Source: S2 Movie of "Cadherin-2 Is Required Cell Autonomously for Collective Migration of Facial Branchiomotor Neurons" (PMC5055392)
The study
In the zebrafish hindbrain, facial branchiomotor neurons (FBMNs) are born in rhombomere 4 and normally move caudally to rhombomere 6. The authors ask what the adhesion molecule Cadherin-2 does inside these neurons, using a stable transgenic line (vc25) in which the islet1 promoter drives a dominant-negative Cadherin-2, lacking ectodomains 1-4, in cranial motor neurons.

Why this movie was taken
It is the dominant-negative half of a pair; S1 Movie shows Tg(isl1:GFP) embryos without the transgene. Here the live embryo is Tg(isl1:GFP)/Tg(isl1:cdh2ΔEC-mCherry)vc25, described in the text as homozygous for these recordings. Green is GFP in the motor neurons; red is the mCherry-tagged dominant-negative Cadherin-2. Single panel, maximum projections of z-stacks, 7 frames, 5 min apart, at 28.5°C. Age is given as 18-22 hpf in the text and 20-24 hpf in a figure legend. No scale bar or clock is printed. Orientation is not stated for the movie.

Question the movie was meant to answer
How do the cell bodies of FBMNs expressing this protein behave over about half an hour, in position, direction and speed?

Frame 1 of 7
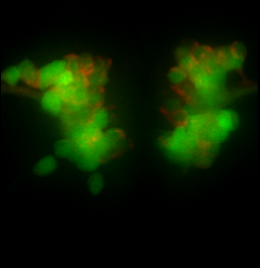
Facial branchiomotor neurons sit in two groups flanking the hindbrain midline, each a crowded cluster of cell bodies. Known from other work: these neurons are born in rhombomere 4 and move tail-ward to rhombomere 6 through planar-polarised neuroepithelium, trailing axons that exit in rhombomere 4 [PMC4798406]. Cadherin-2 binds its counterpart on neighbouring cells through its outer domains and couples to actin through catenins. The truncated protein lacks most of the binding ectodomain but probably still competes for catenins, so the experiment asks whether the neurons need their own Cadherin-2 to move cohesively and in one direction.

GFP fills the somata, while the mCherry-tagged protein outlines many cell margins, as expected for a membrane protein; its level varies widely between neurons. A process bundle, probably the facial nerve root, leaves each cluster laterally, which suggests that rhombomere 4 lies at that level and that the tail lies toward the end where two neurons sit apart from one cluster. One of these is elongated head-to-tail; the other is elongated obliquely and bears a faint process with a splayed tip, reaching laterally and tail-ward over more than a cell diameter. Across the midline, a medial neuron holds out a tapered, mCherry-tipped protrusion. Two somata line up beside the root on the detached-cell side, off the expected caudal route. Most neurons remain packed together, so adhesion is not abolished. One frame cannot show direction or speed.

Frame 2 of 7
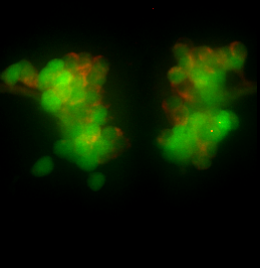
Over these five minutes the neurons change shape and move protrusions about while their bodies hold place. In the isolated caudal neuron the caudal tip pulls in by about a quarter of a cell diameter and the cell goes from elongated to rounder without advancing. Across the midline, the medial neuron swings its mCherry-tipped protrusion from pointing toward the midline to pointing headward along the cluster edge, while its round body stays put. The lateral detached neuron edges sideways by about a tenth of a cell diameter beyond the shift shared by the field, toward the side where it holds its splayed process. Its direction differs from its neighbour's, and the root-side neurons hold station, so whole-embryo drift does not explain these changes.

In normal embryos these neurons average about 0.11 micrometres per minute in rhombomere 4 [PMC2857861], so one five-minute interval should move a soma only a small fraction of its diameter; lack of headway is not yet evidence of a defect. What the interval does show is that neurons carrying the truncated Cadherin-2 can still remodel their shape and redirect protrusions. The outermost neurons beside the root stay in contact, so local adhesion persists.

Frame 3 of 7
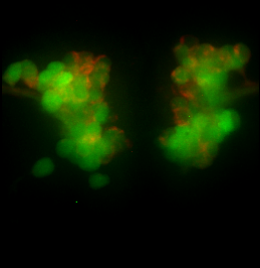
The neurons keep reshaping without gaining ground toward the presumed tail, and one withdraws a protrusion. Across the midline from the detached cells, the medial neuron loses its tapered, mCherry-tipped extension: the bright membrane now lies against the corner of its rounded body, so the reach is pulled in by about a quarter of a cell diameter beyond the slight shift shared by the whole field. The body behind it stays in place. In migrating cells generally, such withdrawal follows when a protrusion fails to hold its contacts. In normal embryos these neurons also extend and retract filopodia as they move, and planar polarity signals decide which are kept [PMC4798406], so one retraction cannot be pinned on Cadherin-2; a neuron rolling in depth would look similar.

The isolated caudal neuron, rounded at the last frame, now elongates across the embryo's axis. It can still deform, but its long axis is not held along the expected route, which hints at unstable polarity more than simple immobility. The other detached neuron stops moving laterally, and its process toward the same side still ends in a splayed, forked tip. The clusters' caudal borders do not advance, and the root-side neurons remain in contact.

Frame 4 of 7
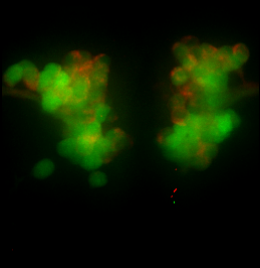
The neurons keep changing shape, and the one that begins to change place goes the wrong way. At the midline-facing edge of the cluster on the detached-cell side, an oval neuron becomes angular, with a blunt corner toward the midline, while its body shifts headward by about a fifth of a cell diameter; the roots do not move with it. Beside the nerve root, the GFP-brightest neuron swings its long axis from mostly across the embryo toward head-to-tail, yet its centre hardly moves and an mCherry-marked border now separates it from its neighbour. This fits neurons with a working cortex whose movements are not aligned along the expected route, although turning in depth or squeezing by neighbours could also reshape these cells.

The isolated caudal neuron rounds up again without advancing, so its transverse elongation was transient. The lateral detached neuron's process forks partway along, as an exploring growth cone or leading process would, though its soma stays put. Across the midline, the neuron that withdrew its protrusion now rounds up, with mCherry concentrated along its caudal side, and the protrusion does not return. The root-side neurons still touch.

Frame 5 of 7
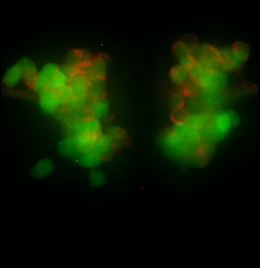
The midline-facing neuron on the detached-cell side continues headward by roughly a fifth of a cell diameter and begins to part from the neuron behind it, so the clearest displacement so far runs against the expected route. It also rounds up and loses its blunt corner, so the angular shape was transient. Elsewhere the changes are reversals in place: the GFP-brightest neuron near the root swings from head-to-tail to a more oblique axis, and the isolated caudal neuron turns from round to boxy without advancing. The clusters' caudal borders sit slightly headward while the roots barely move, so there is no caudal gain.

Across the midline, the rounded neuron at the caudal cluster's medial corner shifts its mCherry signal from its medial pole to the side facing its neighbours. The neuron just rostral to it gathers mCherry into a sharp crescent along its medial and caudal margin. The membranes may be rearranging at these contacts, but cells turning in depth would look the same in a projection. Movement without a shared caudal course could come from weakened adhesion or from poorly read directional cues, and neither is labelled here. The root-side neurons remain attached, so contact itself persists there.

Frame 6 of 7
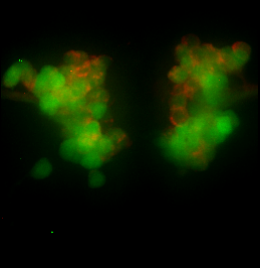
The neurons spend another five minutes reshaping in place, and none takes a clear step toward the presumed tail. Both clusters' caudal borders move slightly that way, but so do the nerve roots, by at least as much on the detached-cell side, so this is largely shared movement of the tissue or field. The isolated caudal neuron goes from boxy back to round, and its detached neighbour shortens slightly as its medial end draws in, with little movement of its centre. Its lateral process now looks like a thin, mostly unbranched line, so the fork seen earlier did not last.

Within that cluster, the lateral neuron at the caudal end rounds up. The neuron that had moved headward along the midline-facing edge stops there, and the gap behind it stays open. Just rostral to it, a neuron with mCherry-marked margins becomes distinct from the GFP-bright cells beside it, though a change in depth could do the same. Across the midline, the mCherry crescent and the laterally placed patch both persist, so these are not one-frame flickers. The neurons probably keep a contractile cortex; whether adhesion or guidance is what fails to turn it into progress cannot be told from these markers. The root-side neurons still touch.

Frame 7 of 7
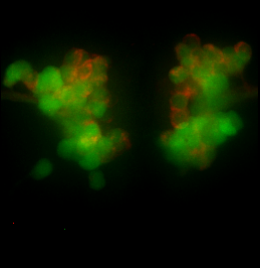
The neurons end the half hour still reshaping without net progress toward the presumed tail. The isolated caudal neuron lengthens head-to-tail and its caudal edge reaches slightly further, but its rostral edge shows no matching advance, so this is elongation, not a step. Both clusters' caudal borders hold, while the lateral neurons at their caudal ends edge outward, away from the midline, by up to a quarter of a cell diameter. The neuron that moved headward along the midline-facing edge stays there, with a clear gap between it and the neuron behind.

Beside the root, the GFP-brightest neurons draw into a narrower profile. Rostral to them, mCherry streaks resolve into a ring around one neuron. Across the midline, the caudal cluster's medial neuron again carries mCherry on its medial side, so the earlier shift was reversible; focus could contribute to both changes. The root-side neurons still touch.

Together this suggests motile cortices without sustained caudal polarity. Impaired Cadherin-2 function is a plausible cause, but no force, actin or catenin is visible, so failed traction and disrupted directional cues fit equally well, and half an hour is short for neurons this slow. Attributing the behaviour to the transgene needs the control.

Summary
Facial branchiomotor neurons normally combine shape change, adhesion and directional cues to move from rhombomere 4 to rhombomere 6. Here they express a truncated Cadherin-2, which probably competes for catenins. At 0 min they form a packed cluster on each side of the midline, with two neurons detached caudally on one side. From 0 to 10 min, a medial neuron on the other side swings and then withdraws a mCherry-tipped protrusion, and the isolated caudal neuron rounds, then elongates transversely. Between 10 and 20 min that neuron rounds again and becomes boxy, while a midline-facing neuron in the cluster on its side moves headward and starts to part from the neuron behind it. From 20 to 30 min the isolated neuron re-rounds, then lengthens head-to-tail without stepping forward. Both clusters' caudal borders stay essentially where they began. The nerve roots and the GFP-brightest neurons beside one of them shift tail-ward by about a quarter to a third of a cell diameter, so tissue movement may carry those neurons and the root-to-border distance shrinks. Most contacts persist, so cohesion is not abolished, although the headward-moving neuron opens a gap.

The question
The movie answers this partly. Over 30 min most neuron bodies move less than half a cell diameter, with frequent reversals and no shared caudal course. The largest clear displacement is headward, about half a cell diameter (frames 1 to 5). A rostral, mCherry-bright neuron across the midline moves about a third of a diameter laterally, and the isolated caudal neuron ends slightly headward of its start, while its detached neighbour ends about a quarter of a diameter lateral and tail-ward. Smallness of movement alone is weak evidence: normal neurons average 0.11 micrometres per minute in rhombomere 4 and 0.17 in rhombomere 5 [PMC2857861], only about 3 to 5 micrometres in 30 min. Mixed directions are more telling. In the control movie the neurons form long head-to-tail files, and one neuron between groups advances about a third of its length tail-ward in 30 min and roughly twice that in 60, although not every control neuron advances. Absolute speed is not available here without a scale bar, and crowding and projection hide many tracks. Tail-ward direction is inferred from anatomy and matches the control's layout. One embryo per condition cannot establish the cause. In cerebellar granule neurons lacking Cadherin-2, speed was kept but direction became random [PMC2766073], a precedent for a directional defect.

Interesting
1. Both detached neurons show little mCherry, whereas many rostral and medial neurons have strong outlines. Lower dominant-negative levels might permit farther travel, but at least one neuron still in the caudal cluster is about as faint, so low level does not suffice. Confidence is low, with two cells. Correlating single-cell mCherry with displacement, and transplanting single neurons, would test this.

2. The lateral detached neuron bears a faint process pointing laterally and tail-ward, present from frame 1; its tip is splayed or forked through frame 4 and thinner afterwards. It could be a leading process or an axon. Confidence is high that it exists, low about its identity. Caudal neurons in the control also send out lateral processes, so it is not specific to the transgene. Sparse membrane labelling and axon tracing would identify it.

3. Across the midline, one mCherry-ringed neuron is present from the start, loses its protrusion by frame 3 and gains a bright crescent in frames 5 and 6; a second ring becomes clear rostral to it by frame 7. The neurons may be rounding up along the medial edge, perhaps from altered contact with neuroepithelium. Confidence is moderate for the change, low for the cause, since focus could contribute. Faster full z-stacks with labelled neuroepithelial membranes would separate these.

